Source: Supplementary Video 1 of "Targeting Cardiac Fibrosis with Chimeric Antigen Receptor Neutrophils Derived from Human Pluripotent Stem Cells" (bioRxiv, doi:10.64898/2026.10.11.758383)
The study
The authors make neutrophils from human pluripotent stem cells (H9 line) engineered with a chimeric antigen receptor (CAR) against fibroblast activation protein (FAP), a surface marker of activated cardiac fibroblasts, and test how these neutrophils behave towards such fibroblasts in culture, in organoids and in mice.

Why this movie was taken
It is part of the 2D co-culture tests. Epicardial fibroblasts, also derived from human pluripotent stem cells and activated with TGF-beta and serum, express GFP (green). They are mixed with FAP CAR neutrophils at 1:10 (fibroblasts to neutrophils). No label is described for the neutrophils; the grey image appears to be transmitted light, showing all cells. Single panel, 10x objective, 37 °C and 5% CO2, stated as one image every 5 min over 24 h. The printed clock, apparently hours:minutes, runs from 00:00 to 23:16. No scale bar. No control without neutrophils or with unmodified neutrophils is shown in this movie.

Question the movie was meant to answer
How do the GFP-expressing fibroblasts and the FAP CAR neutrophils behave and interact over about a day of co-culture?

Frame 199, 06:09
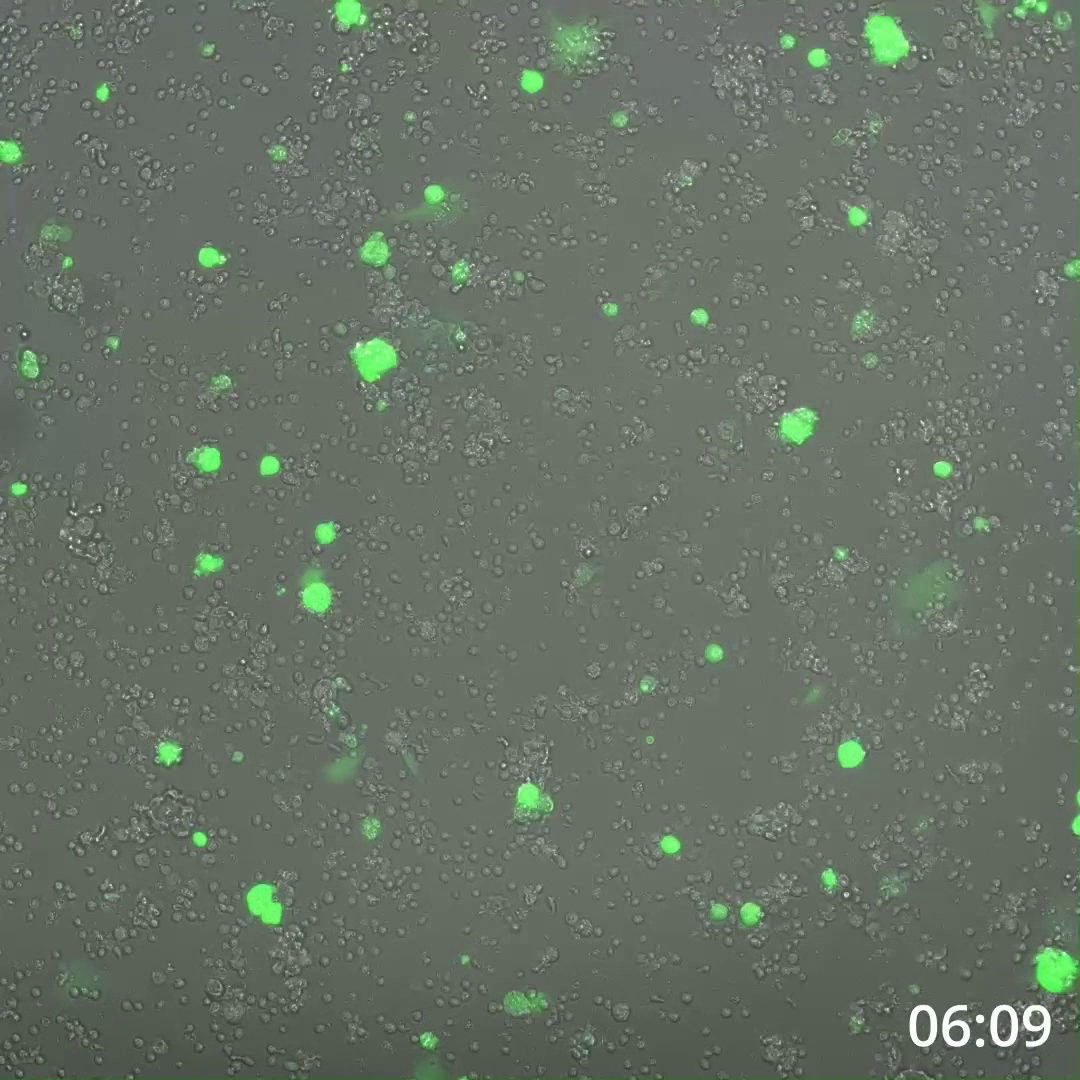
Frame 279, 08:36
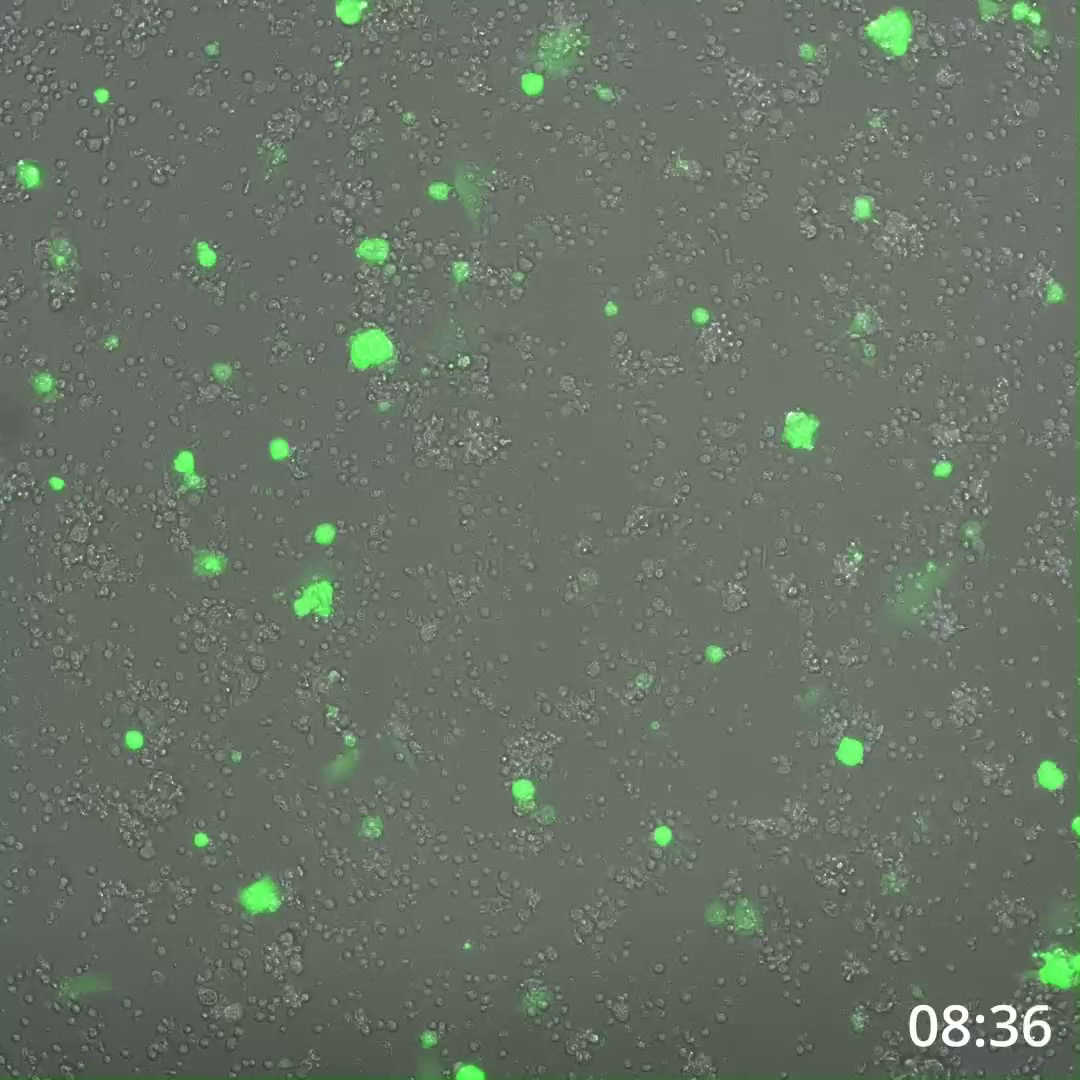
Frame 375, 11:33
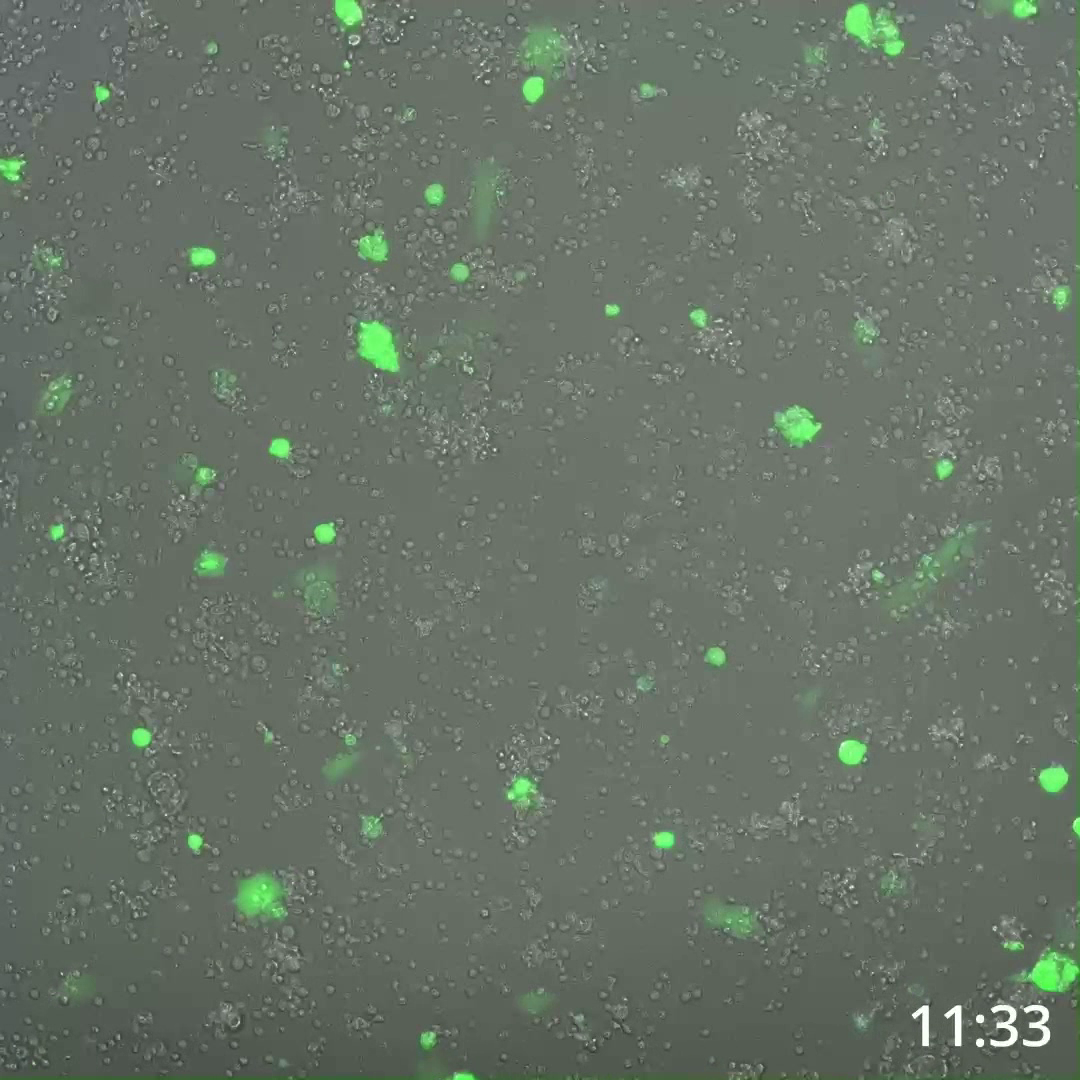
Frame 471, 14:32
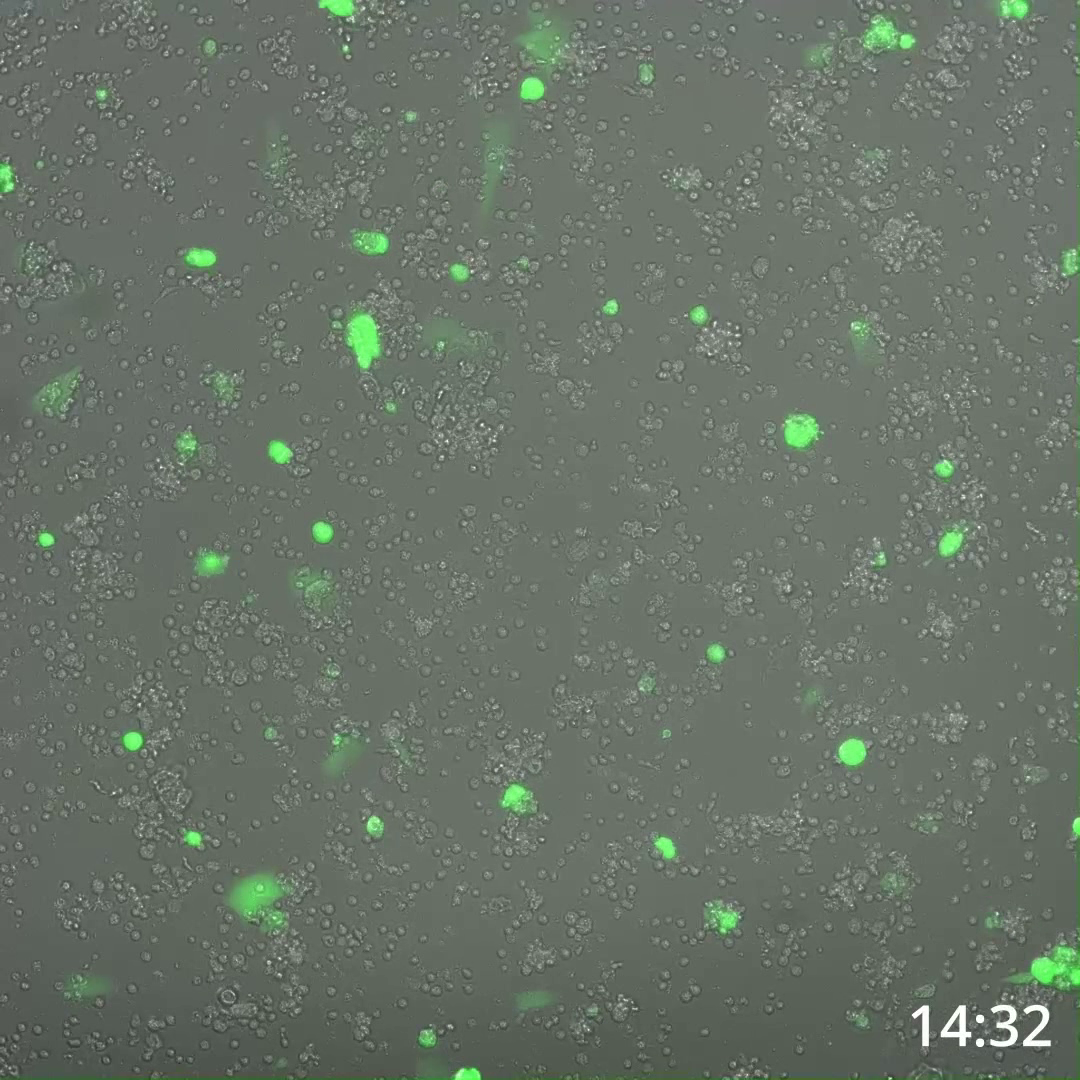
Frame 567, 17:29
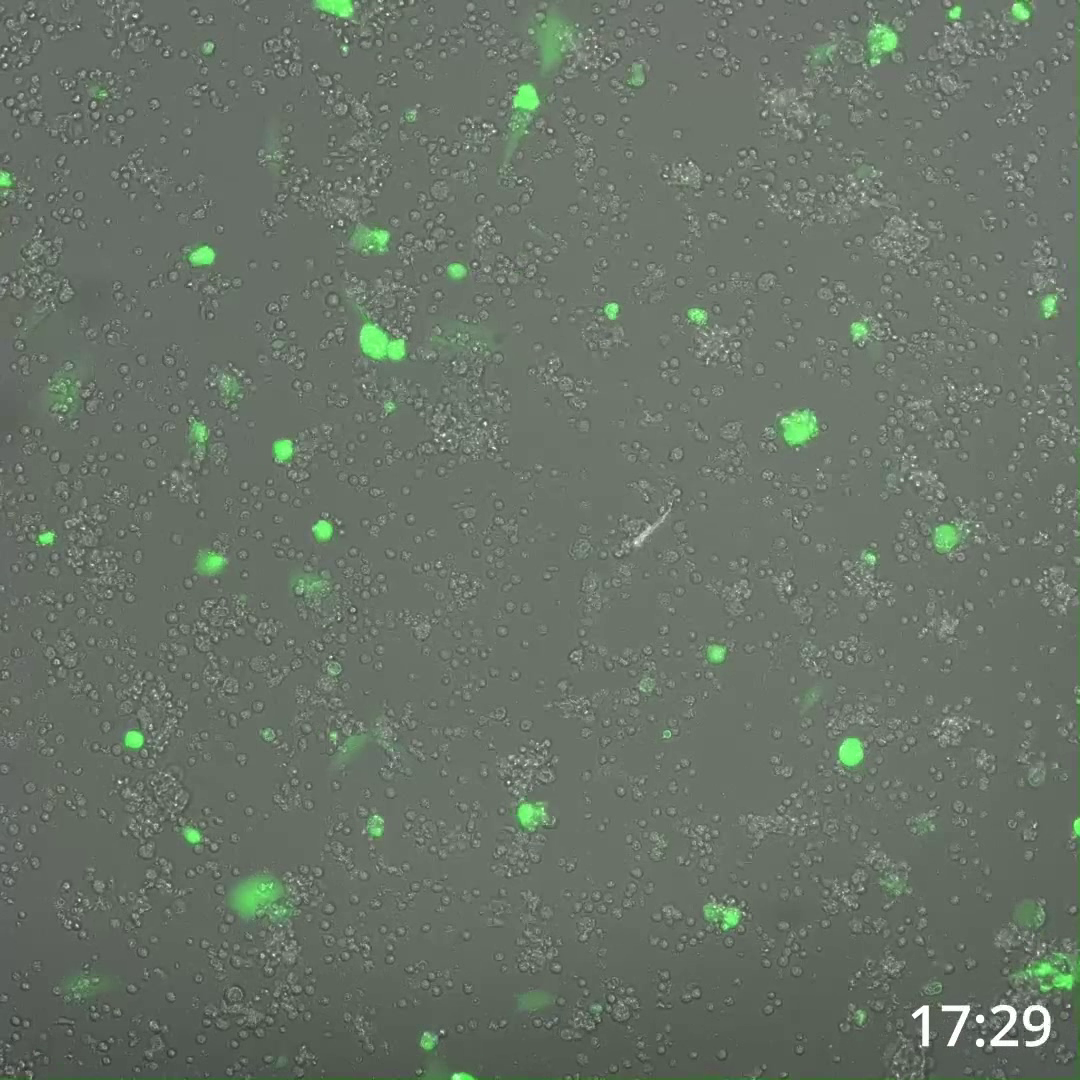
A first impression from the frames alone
A small elongated GFP-positive body leaves a fibroblast clump and joins a small-cell group. Seen: a GFP-positive body much smaller than most fibroblasts separates from the edge clump at about 11:30, appears at several displaced positions around 12:00-13:17, and joins a small-cell group by about 14:20, where it dims. Established: neutrophils can bite off or engulf parts of target cells. Inference: it may be a neutrophil carrying fibroblast material, a fragment dragged by a neutrophil, or a small fibroblast. Dimming after arrival could be acidification or digestion, but also leakage or covering. If it is uptake, it would be more direct evidence of effector action than fibroblast loss.

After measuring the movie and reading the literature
Fibroblast fragment breaks off, wanders, then fades
In one case, a small beaded piece of a green fibroblast clump came loose, moved about for over two hours among unlabelled small cells (presumably the engineered neutrophils), and then spread out and lost its green signal, more like a dying fragment that leaks than a piece shown to be eaten by a neutrophil.

What is there. At the lower right edge a bright GFP fibroblast clump carries a beaded protrusion from at least 08:39. A cluster of unlabelled small cells, presumably neutrophils, touches its tip, and by frame 369 (about 11:23) the piece is free. It is 15-25 px long and covers 231 px in total, never more than 66 px from its start; field drift is at most 0.5 px. The first reader's event is real, as one event. Two corrections: the piece touches the cluster before it wanders, and it touches the clump again at 453-457 before appearing on the cluster, so continuity there is likely rather than certain.

What moves it? Not known. Surrounding small-cell texture exceeds that at random places just after release and again at 433-441, but not during the wandering between, when it averages about 0.26 against 0.245. I see no small cell enclosing it, and its neighbours change. Some steps are directed, yet its axis is only weakly aligned with motion. Dragging by neutrophils and crawling both remain open.

How it fades. Its green does not decline lastingly during travel. At 461 it becomes a softer patch on the cluster edge, declines to about 4,700 by 481, and is nearly gone at 483, where a pale disc remains in one image. A reference object stays stable. Among 47 small GFP tracks elsewhere in the later movie, five end in a loss of 80% or more, and four of those five leave a grey ghost in place. A blebbed fibroblast in Video 2 does the same. Leakage from a dying fragment is therefore the better reading. Against it, the fading here had two stages and was partly gradual, so late engulfment by the cluster is not excluded.

What the paper says. The authors report contact and disruption only and state that their soluble-antigen assay does not establish target-cell phagocytosis. Fig 4G shows uncommented fibroblast-dye spots near neutrophils. Beaded protrusions that shear into apoptotic bodies, neutrophil bites of a large target and neutrophil uptake of apoptotic vesicles are known.

Verdict. A confirmed single event and no evidence of uptake. With no unmodified-neutrophil or fibroblast-only movie, neither the CAR nor the neutrophils can be credited with the release. Labelled neutrophils, a death dye and a pH-stable fibroblast membrane dye would decide it.

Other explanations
1. A small motile GFP+ cell or fragment moving by itself, about 20%. For: fast, partly directed steps; no excess of neighbours while it wanders. Against: long axis only weakly aligned with motion (median 37-40 degrees, 45 by chance, n=18); nearly still for long spells. 
2. Late engulfment and digestion by the small-cell cluster (461-481), about 12%. For: green is patchy, travels round the cluster edge with it and declines partly gradually. Against: abrupt final loss and pale disc; inside and on top cannot be told apart. 
3. Uptake by one neutrophil during 369-447, about 5%. Against: no enclosing outline, body longer than the small cells, neighbours change. 
4. Artefact only, about 3%: drift and bleaching or exposure excluded; defocus may soften 465-481. 
Across all of these, an identity swap at the clump contact (453-457) is perhaps 20% likely; then the fading body is a second fragment.

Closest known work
PMC4490561 (passages opened), the nearest: apoptotic monocytes form beads-on-a-string protrusions whose beads shear off as apoptotic bodies. Same: a beaded protrusion that comes loose. Differs: monocytes, shown apoptosis; here fibroblasts, no death marker, longer travel. 
PMC5815619 (passages opened): human neutrophils surround T. vaginalis and take internalised bites before it dies. Differs: labelled and internalised there; no internalisation seen here. 
PMC10787834 (passages opened): review, neutrophils engulf apoptotic-cell vesicles. Differs: uptake shown there. 
PMC10119091 (passages opened): hPSC-derived CAR-neutrophils kill glioblastoma cells, reduced by cytochalasin D, read as phagocytosis. Differs: tumour target, no tracked fragment in the passages read. 
PMC10652537 (search abstract only): trogocytosis by CAR NK/T cells. 
Left as new: only one tracked example in a CAR-neutrophil and cardiac fibroblast co-culture.

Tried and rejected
My first reading, that neutrophils drag the fragment throughout, was dropped after the ring test: no excess contact at 381-431. Peak-based neighbour finding was too dense and failed near green pixels. Axis-versus-motion alignment was inconclusive. First reference-object coordinates in a check were empty background; corrected in a check. The tracker of a check gives edge-strip false tracks and many early objects from the first 2 h; the filtered count is a check. A check returned nothing and was rerun as a check. Fading of single detached blebs in Video 2 could not be measured cleanly because the components are merged or faint; it is described by eye only.

